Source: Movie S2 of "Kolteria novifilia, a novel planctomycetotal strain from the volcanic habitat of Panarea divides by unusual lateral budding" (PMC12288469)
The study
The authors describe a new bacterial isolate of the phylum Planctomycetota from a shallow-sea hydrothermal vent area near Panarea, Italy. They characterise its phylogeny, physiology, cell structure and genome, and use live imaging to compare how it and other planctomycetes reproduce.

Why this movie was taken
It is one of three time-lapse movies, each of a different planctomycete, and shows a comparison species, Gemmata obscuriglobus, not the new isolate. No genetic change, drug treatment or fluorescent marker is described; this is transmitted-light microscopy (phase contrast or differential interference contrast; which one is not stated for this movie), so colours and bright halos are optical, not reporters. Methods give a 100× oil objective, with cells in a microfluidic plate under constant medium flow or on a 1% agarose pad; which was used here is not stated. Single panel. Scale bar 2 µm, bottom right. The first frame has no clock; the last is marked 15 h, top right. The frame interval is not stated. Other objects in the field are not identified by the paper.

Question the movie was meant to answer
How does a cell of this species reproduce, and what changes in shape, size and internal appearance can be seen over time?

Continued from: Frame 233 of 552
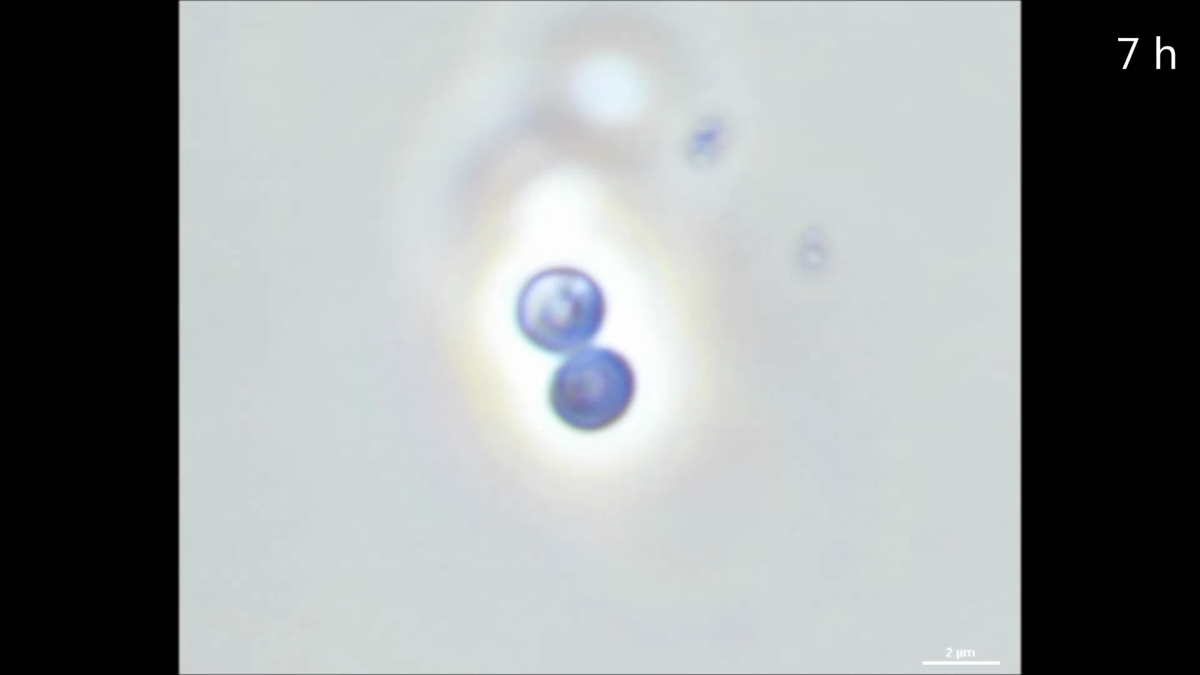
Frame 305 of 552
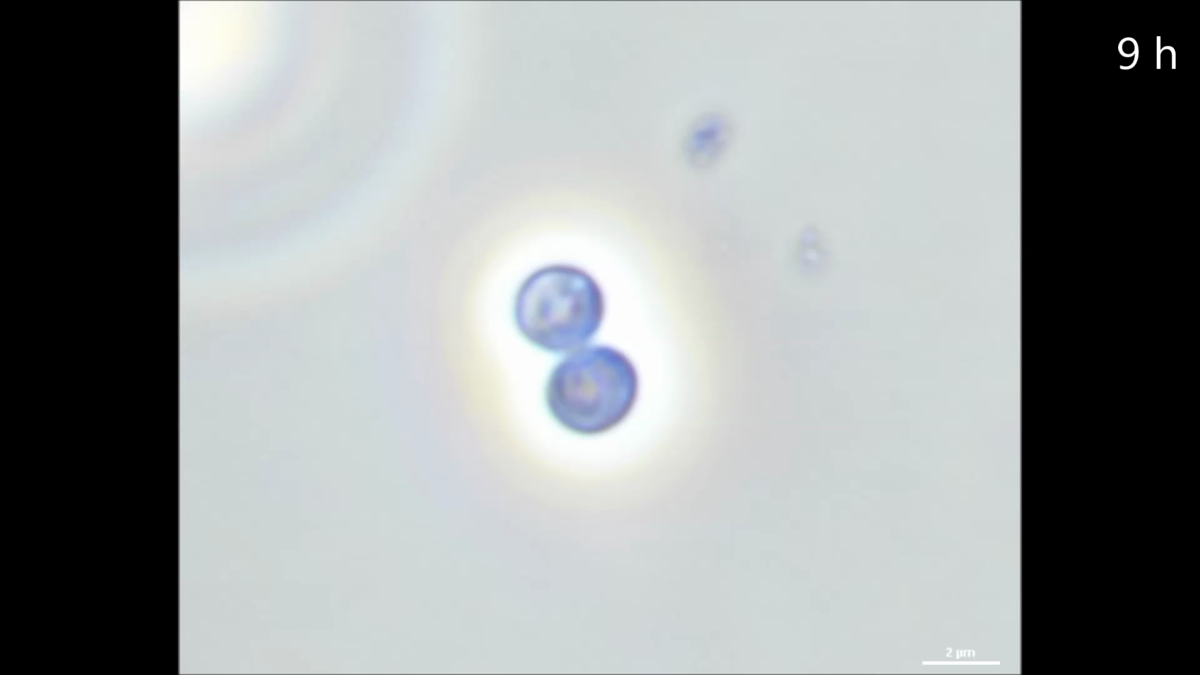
The daughter keeps growing while the mother stays near 2.3 µm, but growth has slowed. Over roughly 2 h the daughter widens gradually from about 2.2 to 2.3-2.35 µm, gaining perhaps 15-20% in volume, and now matches or slightly exceeds the mother. She had seemed to gain more than that in about half an hour, so either envelope addition is tapering off or part of the earlier gain came from tilt or focus.

Near-equal size has not brought visible separation: the narrow junction persists without a gap. The pair may still share a neck, or may have sealed it and simply be stuck together.

The daughter's interior gradually becomes paler and patchier, with a lighter centre, more like the mother's. Membranes and nucleoid could be reorganising as she matures, but her changing thickness or height in focus could look the same. The mother's patches outlast the blurred neighbour, so stray light alone, which I suggested earlier, does not explain them.

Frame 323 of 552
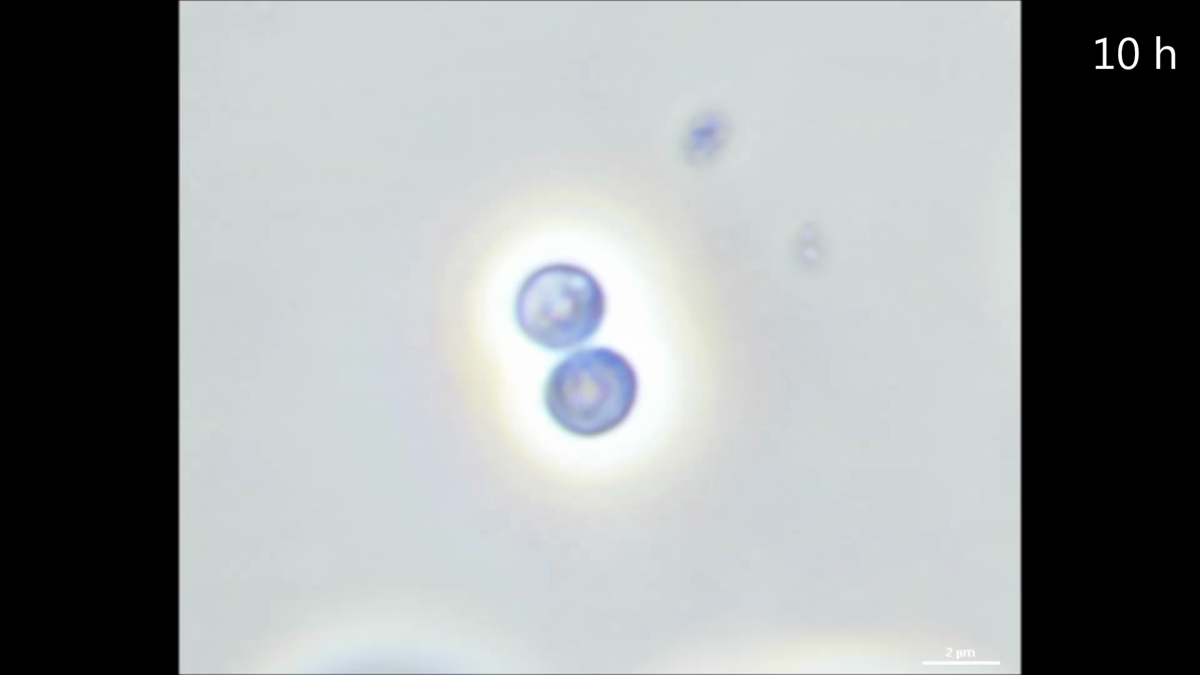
The mother and daughter may be starting to come apart, but the evidence is slight. Over roughly half an hour their centres move only about 0.05 µm further apart, gradually and not in a jump, while the mother stays near 2.3 µm and the daughter reaches about 2.35 µm. Her small gain in width accounts for part of that spacing. Over the same time the pale line where their outlines meet becomes clearer, most of it within about 20 minutes.

The neck may be thinning or already sealed, letting the two walls round up from each other. In earlier work on this species, a passage connected mother and bud until they separated, and separation came about 4 h after the bud reached the mother's size (PMC2656463). Here the daughter matched the mother around two hours ago, so the pair could still be joined. A pale line is weak proof of a gap: one was also visible while the bud was tipping out, and the halo brightens any narrow groove.

Neither cell shows a new bud. Both interiors continue to pale, and the daughter's ringed, pale-centred pattern persists, which is consistent with maturation but does not reveal where her DNA lies.

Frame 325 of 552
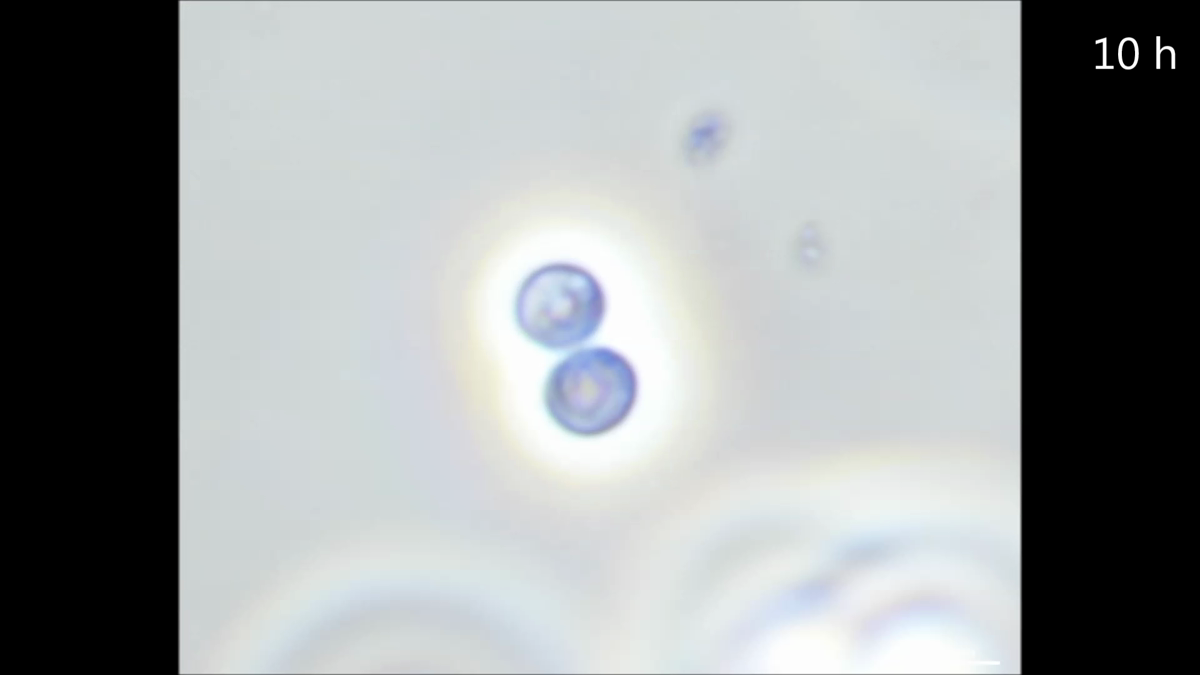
The mother and daughter have not visibly changed over these roughly 5 minutes: both keep their size and round outline, and the thin pale line between them neither widens nor closes. This fits two cells that have largely let go of each other but are held by the surface, though a remaining connection would hold them just as still. Growth over so short a time would be too small to detect.

Large, blurred objects with overlapping rings have moved further into view from the side beyond the daughter. They are probably cells or a small cluster drifting or swimming well out of focus, and they were not released by this pair, which stays intact. The pair does not shift as they approach, so whatever carries them is not strong enough to dislodge either cell.

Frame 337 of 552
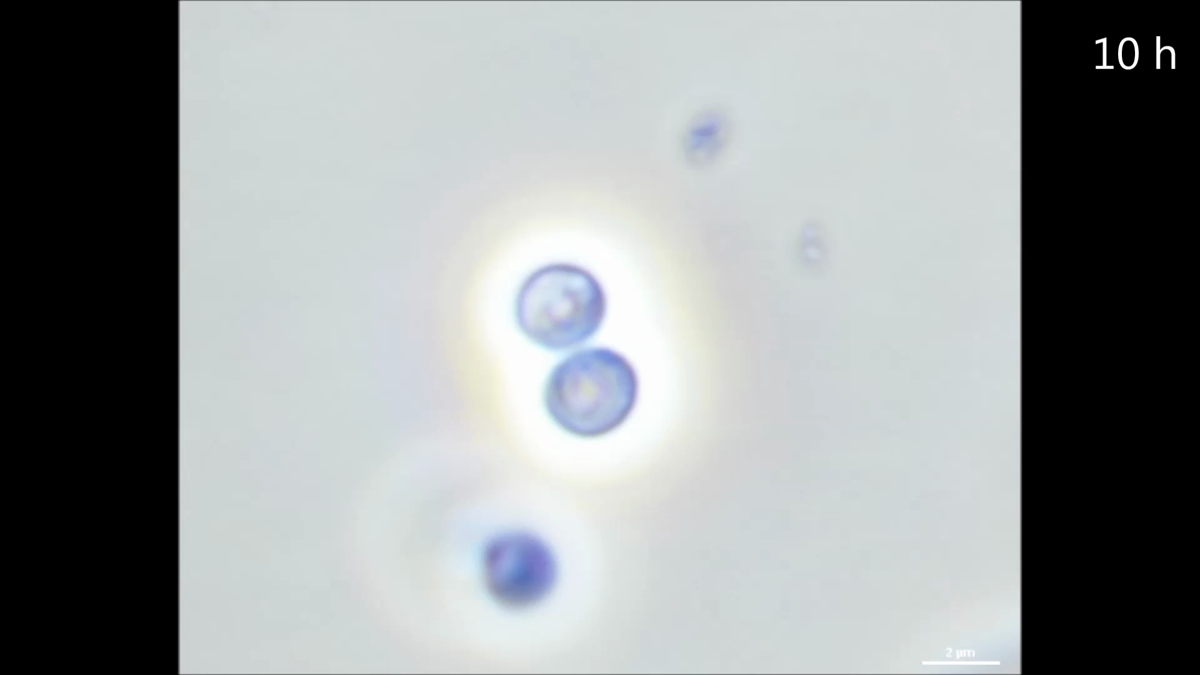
The mother and daughter hold steady as two nearly separate-looking round cells. Over about 20 minutes the mother stays near 2.3 µm and the daughter near 2.35 µm, and the pale line between them neither widens nor closes. Its persistence makes a passing tilt less likely as its cause, but a thin neck, a fine link or surface adhesion could all keep them together. The daughter's growth has slowed too much to detect over this time, and neither cell shows a new bud in profile. Both interiors pale a little further.

The large blurred bodies pass beyond the daughter and out of view in the same direction, roughly 1 µm per minute. Flagellated bacteria usually swim far faster, so slow liquid drift is more likely than swimming. A dark, round body about 1.9 µm wide then appears in focus some 5 µm from the daughter within minutes, with clear medium between them. It is probably another planktonic cell, and it is not her offspring.

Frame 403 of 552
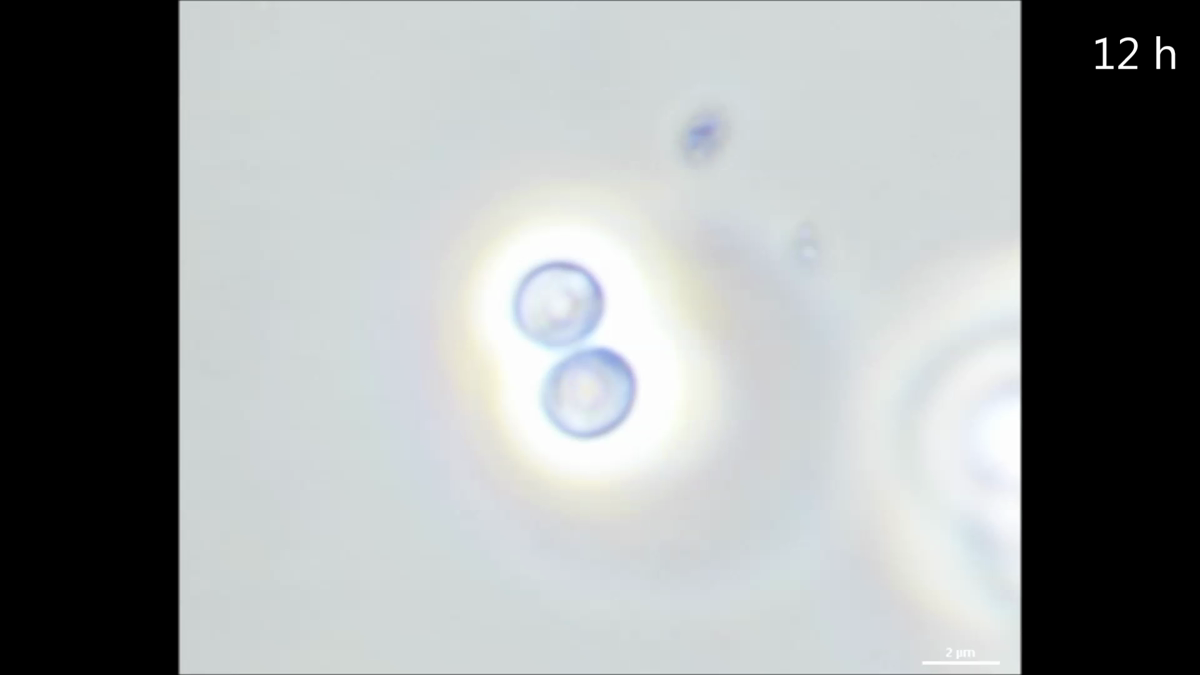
The daughter may still be growing slowly beside an almost unchanged mother. Over nearly 2 h the daughter widens by about 3%, to roughly 2.43 µm, while the mother gains only 1-2%, to about 2.3 µm, which is within error. Their centres move apart by 0.03-0.04 µm, as swelling of two touching cells would require. This continues the budding-phase pattern, in which the daughter adds envelope and the mother does not.

Both cells become steadily paler together and their shared halo strengthens, while the small fixed bodies keep their contrast, so a focus drift of the field is unlikely. They are probably gaining thickness or dense material along the light path, or rising slightly; a bud hidden above or below either cell is possible, since neither shows one in profile. As the interiors pale, the line between the cells also becomes less distinct, so it neither confirms nor rules out separation.

The daughter's ringed interior fades until she closely resembles her mother. This fits maturation, but does not prove it. A round, pale, strongly haloed cell of the same size passes briefly in focus, which makes it more likely that some visitors are *Gemmata*. The blurred body arriving now is well out of focus and unattached.

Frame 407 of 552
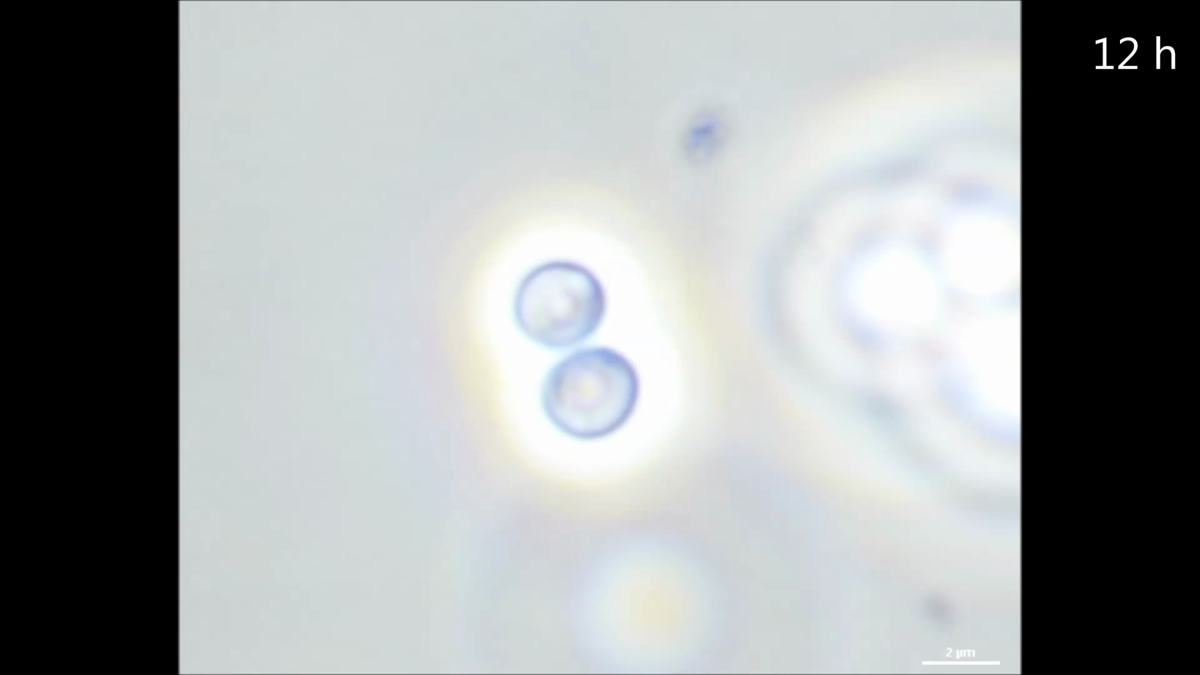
The mother and daughter have not visibly changed: over roughly 5 minutes both stay round and the pale line between them persists. Neither shows a bud in profile. The daughter's slow widening could not be measured reliably in so short a time with a bright object nearby, so this neither supports nor weakens the growth suggested earlier.

The blurred visitor is now seen to be a group, with at least three bright centres inside shared rings. It comes several micrometres further into view, which fits drifting better than steady swimming. It may be *Gemmata* cells that stayed together after budding, as this pair has, or an aggregate; its blur prevents identification. A separate blurred body beyond the daughter also arrived within minutes and is not her bud.

The smaller fixed object is no longer visible, probably masked by the group's bright halo. The pair stays in place, so surface adhesion still seems to hold it.

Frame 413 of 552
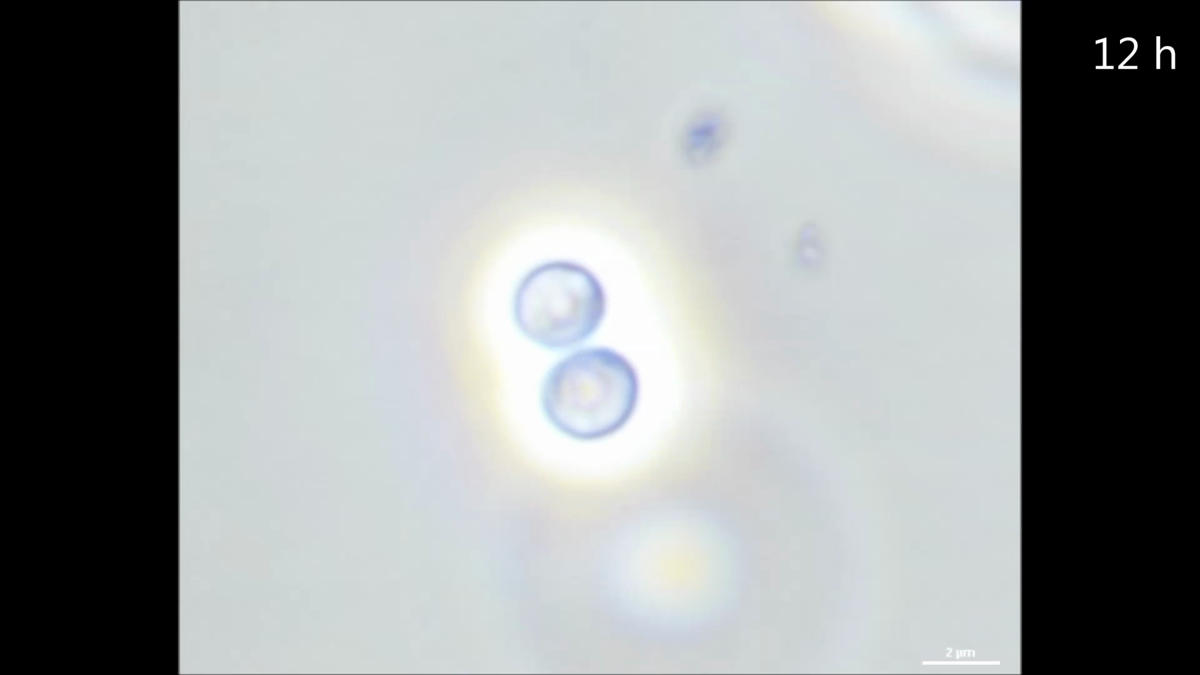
The mother and daughter did not visibly change over these roughly 10 minutes. Both stay round, the pale line between them persists, and neither shows a bud in profile. Growth at their recent rate would be undetectable in so short a time.

The blurred group moves away as a unit, travelling about 5 µm in the first few minutes and soon lying almost wholly out of view. While they remain visible, its three bright centres keep roughly the same arrangement, the nearest two about one *Gemmata* diameter apart. They are probably cells stuck together, perhaps siblings that stayed joined, though blur prevents identification. The small fixed object reappears as the group leaves, so it was indeed masked.

The separate blurred body beyond the daughter shifts only a micrometre or two, first one way and then back. That fits a loosely held cell or particle jostled by the liquid better than steady flow, while the pair remains firmly in place.

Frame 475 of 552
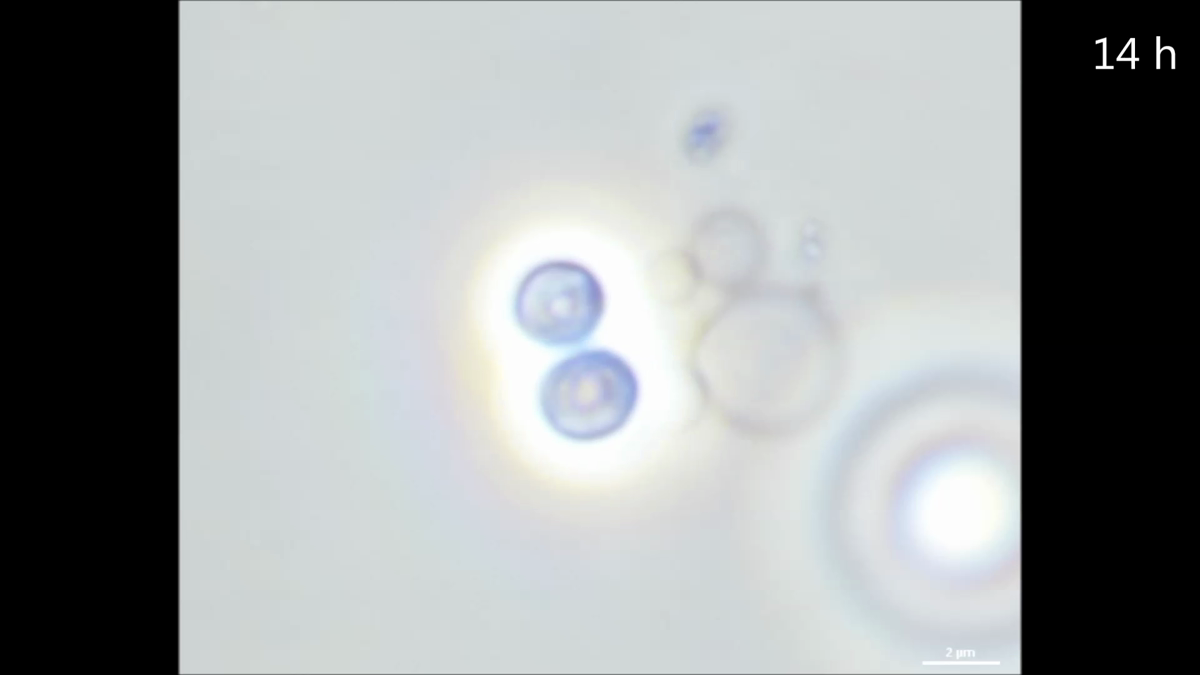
Both cells change abruptly at the moment a group of pale spheres appears beside them. For over an hour the mother and daughter only grow paler. Then, between two images about 5 minutes apart, thin-edged spheres appear next to the pair, and in the same step both interiors darken, their halo shrinks and the mother's outline narrows by about 3%. The small fixed bodies keep their contrast, so this is not a field-wide focus shift.

The largest sphere swells from about 2.9 to 3.4 µm within the next 5 minutes and reaches about 3.7 µm over the following quarter hour, roughly twice its first volume if it is truly spherical. Its rim blurs as it widens, so a change in height may exaggerate this. Very low contrast and swelling fit a fluid-filled membrane vesicle or an emptied cell ghost taking up water, not an intact cell or a bud. The group then shifts by about 0.7 µm, showing it is loosely held, and a third, smaller sphere becomes clear near the mother.

The shared timing suggests one cause. The two cells may have lost dense contents, or something hidden above or below them, possibly new buds, may have burst; spheres drifting in and altering the light path is also possible. Neither cell has lysed: both keep whole outlines. The junction briefly looks bridged, with the pale line faint, then clears, so this line still does not prove separation. The bright blurred body that arrives last is at another depth.

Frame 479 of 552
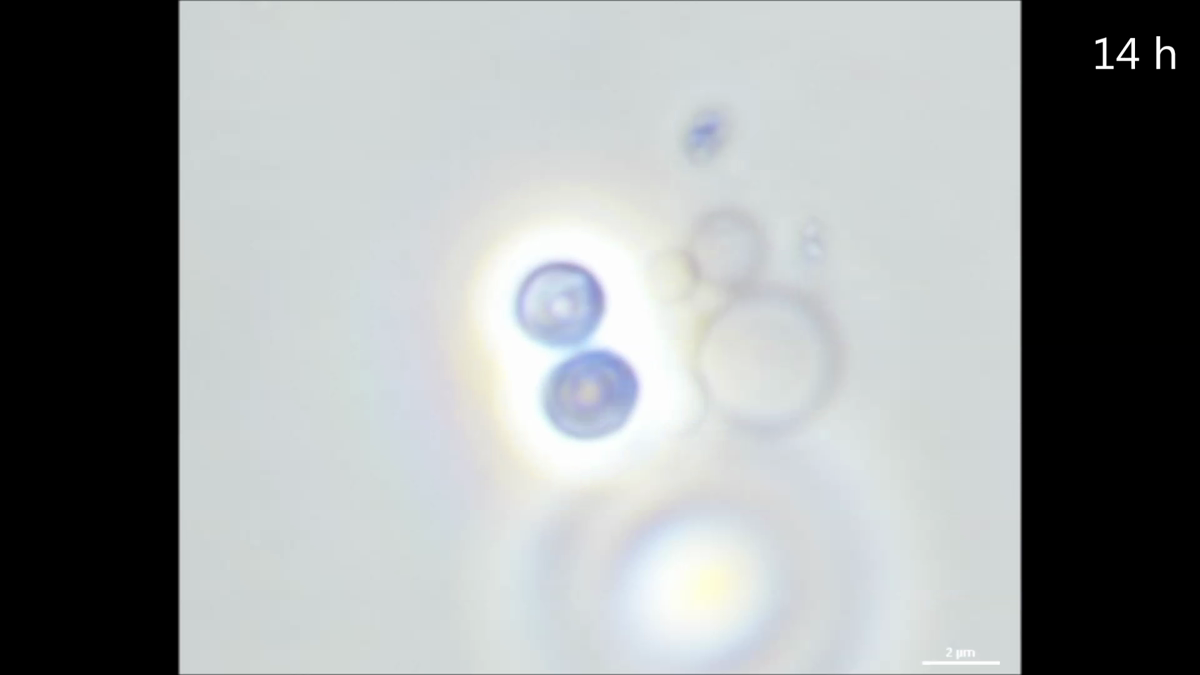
The daughter changes suddenly while the mother does not. Over about 5 minutes her interior darkens markedly, most strongly on the side facing the spheres, and she narrows by about 2%; the mother keeps her size and brightness. The narrow pale space between them persists, and neither shows a bud.

A whole-field focus drift would not affect one cell alone, and the small fixed bodies look the same. Stray light from the blurred body now near the daughter, a slight tilt, or light bent by the neighbouring spheres could contribute. Losing water or contents would fit darkening together with shrinkage, but the movie does not measure her density, and the width change is close to error.

The pale spheres hold their arrangement. The largest measures about 3.6 µm with a more even rim, so the swelling seen earlier has stopped or slightly reversed, and it does not burst. That fits a sealed, fluid-filled vesicle or ghost nearing balance with the medium. The small irregularity on its rim is gone, perhaps a particle that left or a focus effect.

The blurred body, if it is the same one, has travelled about 7 µm, while the pair stays in place, probably held by adhesion.

